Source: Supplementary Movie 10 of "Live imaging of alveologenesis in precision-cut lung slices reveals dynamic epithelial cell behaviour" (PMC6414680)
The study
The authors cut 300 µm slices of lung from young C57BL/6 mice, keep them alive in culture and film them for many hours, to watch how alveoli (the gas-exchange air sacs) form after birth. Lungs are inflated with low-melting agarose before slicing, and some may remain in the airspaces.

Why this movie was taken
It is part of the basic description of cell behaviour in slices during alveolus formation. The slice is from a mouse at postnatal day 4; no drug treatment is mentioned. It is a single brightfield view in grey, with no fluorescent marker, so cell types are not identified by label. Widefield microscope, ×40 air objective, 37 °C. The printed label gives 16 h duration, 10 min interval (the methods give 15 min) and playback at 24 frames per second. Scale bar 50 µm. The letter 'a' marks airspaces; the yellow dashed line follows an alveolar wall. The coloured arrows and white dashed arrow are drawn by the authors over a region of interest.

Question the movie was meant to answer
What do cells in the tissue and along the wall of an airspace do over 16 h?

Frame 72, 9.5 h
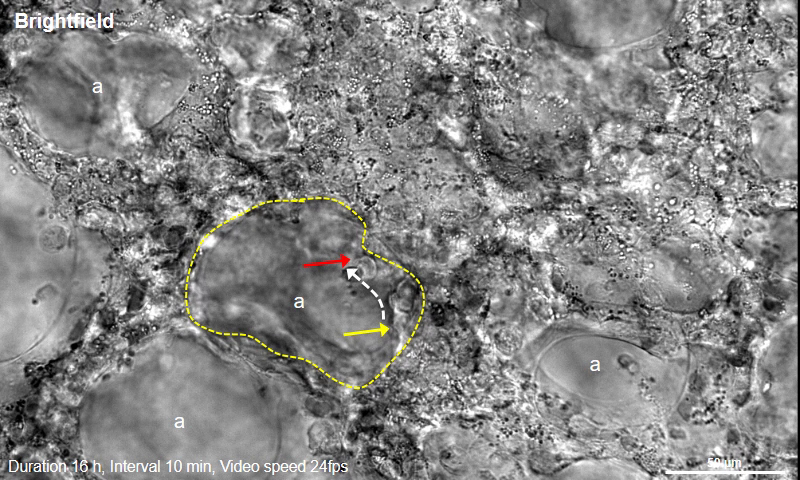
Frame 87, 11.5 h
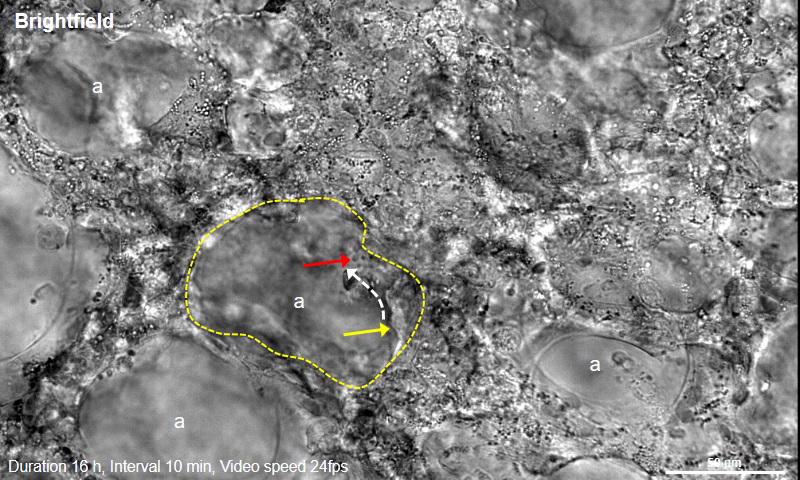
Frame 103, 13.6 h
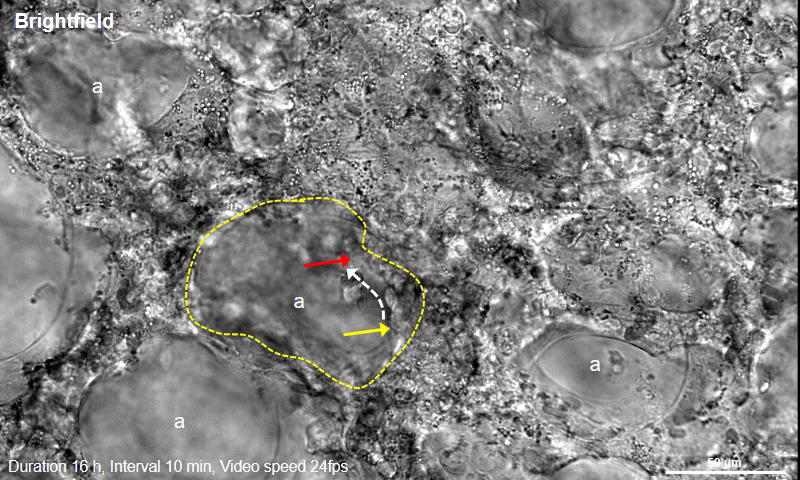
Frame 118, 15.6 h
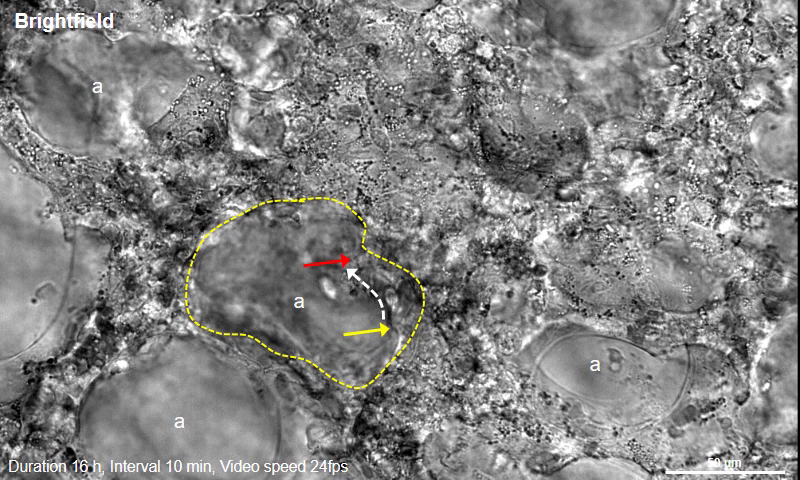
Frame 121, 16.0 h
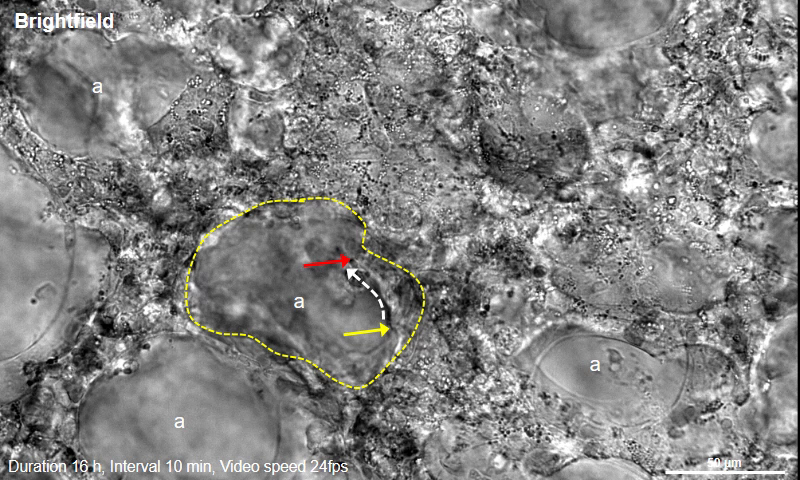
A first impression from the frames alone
A granular cell that was still for 13 h disappears within one sampled interval while a process appears on the adjacent wall. Seen: a round, granular cell about 11 µm wide holds its place until about 13.3 h. It is gone at 13.6 h, when a slender dark process hangs from the nearby wall, and that process becomes a granular tongue by 16.0 h. A second faint rounded outline and a long thin line in the same airspace remain visible, which argues against a simple focus change. Inference: a resting macrophage may have switched to spreading or crawling, or the cell may have ruptured, detached or been engulfed by a wall cell. An abrupt switch after long quiescence, with a wall process appearing at the same time, is not explained by the background.

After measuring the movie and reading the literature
Resting airspace cell vanishes beside a reaching process
In one newborn mouse lung slice, one round cell that sat still in an air sac for over 13 hours was gone in the next picture, about 10 minutes later, while a thin strand from the wall lay along its old edge and then shortened; what removed the cell was not tested.

The cause of this disappearance is untested. Deciding it needs the original z-planes near 13.5 h, cell markers or a death dye, none of which is in the released movie. What follows is one event: 1 cell lost of 3 comparable round airspace cells followed, with 0 of 2 lost in the other brightfield movies.

Seen: a round, granular cell about 11.5 µm across sits near the wall of the far-left airspace for more than 13 h and is absent in the next exposure, about 10 min later. Frames 101 and 102 are one duplicated exposure. A faint outline and a thin line in the same airspace keep their place and contrast across the loss, so a focus jump or drift does not explain it. The paper's Fig. 5 shows the cell at 0 h and not at 16 h, without comment.

The first reader's claim that a process appears at that moment needs correcting. A dark body lies on the cell's wall side from about frame 49 and is clear from frame 66, though it is intermittent. New at frame 103 is a strand joining this site to the wall, with a granule where the cell had been. Its tip then shortens by about 5.5 µm in about 20 min.

The simplest reading is removal by another cell, engulfed or dragged into the wall (about 45%). Several findings speak against certainty. The strand is too small to hold the cell, no cell-sized phagosome is seen, and the strand extends again when no target remains. The cell may instead have crawled away (25%), left the displayed plane (15%) or ruptured (12%). Halo loss before the event could partly reflect focus, the interior stayed dark to the end, granules kept moving, and the possible residual ring does not exceed the strongest background match.

The passages read in the source mention only fast-moving cells, presumably neutrophils, and the extension of a different cell. The Supplementary Information PDF was not opened, because the call limit was reached. The nearest known result that I opened is the capture of dying neurons at the tips of microglial extensions in zebrafish; embryonic epithelium can also clear dying cells. What is left as new is at most one unlabelled candidate for such behaviour in a neonatal lung slice.

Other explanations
1. The round cell was alive and crawled into the wall, the strand being its trailing tail (about 25%). For: 10 min is enough for a leukocyte to move a cell length (general knowledge); internal granules keep moving; the strand shortens toward the wall. Against: a separate dark body beside the still-round cell earlier; the strand re-extends from the wall later.
2. Out-of-plane displacement, perhaps pushed by the moving process (about 15%). For: a single displayed plane from a 50-60 µm stack; the missing volume. Against: no blurred disc; neighbours stay sharp. Cannot be excluded without z-planes.
3. Rupture or lysis (about 12%). For: halo decline, granule left for one or two frames, possible ring. Against: no swelling, interior stays dark to the end, no debris cloud. Halo decline may partly be focus.
4. Artefact: splice, drift, duplicated frame or focus jump (about 3%). Against: checks, and the figure's 16 h still lacks the cell.

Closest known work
Nearest opened: PMC9674339 (opened in part). Zebrafish microglia engulf apoptotic neurons at the tips of extensions averaging 20 µm and carry them to the cell body; thick branches retract at 3.6 µm/min; about 40% of attempts abort. Same: a process at a round cell, then shortening. Different: labelled cells, visible phagosome, brain. Left as new, at most: one unlabelled candidate for similar behaviour in a neonatal mouse lung slice.
PMC13522565 (opened in part): zebrafish embryonic epithelium clears apoptotic cells with cups and pushes them with arms; labelled, proven targets.
PMC6193049 (abstract only): efferocytosis of apoptotic type II cells and fibrosis in mouse.
PMC3458805 (abstract only): two-photon film of airway dendritic cells in lung sections.
PMC6414680 (source, opened in part): same movie, event not described in the passages read.
Searches covered titles and abstracts only, so finding no lung film of this kind is weak evidence.

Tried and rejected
Focus jump, drift, duplicates or splice as the cause: rejected.
Swelling before lysis: none found; the early and late circle fits are unstable.
Arrest of granule motion as a sign of death: consecutive-frame correlation ranges about 0.4-0.9 with no rise before loss; not informative.
Residual ring as proof of an agarose pocket: not established; one test passes the 99th percentile, none passes the maximum, and the texture correlation is null.
Halo loss as proof of dying: not accepted, because a neighbouring line lost some contrast too.
Continuous hours-long contact: not accepted, because the dark body is intermittent.
Second disappearance elsewhere: among the top 12 change points displayed in each of the main movie and Movie 7, no other still-cell loss was recognised by eye; Movie 1a was followed only at its one cell.
Automatic tip trace: fails before frame 103 (detached body) and at frame 103 (merges with the thin line).

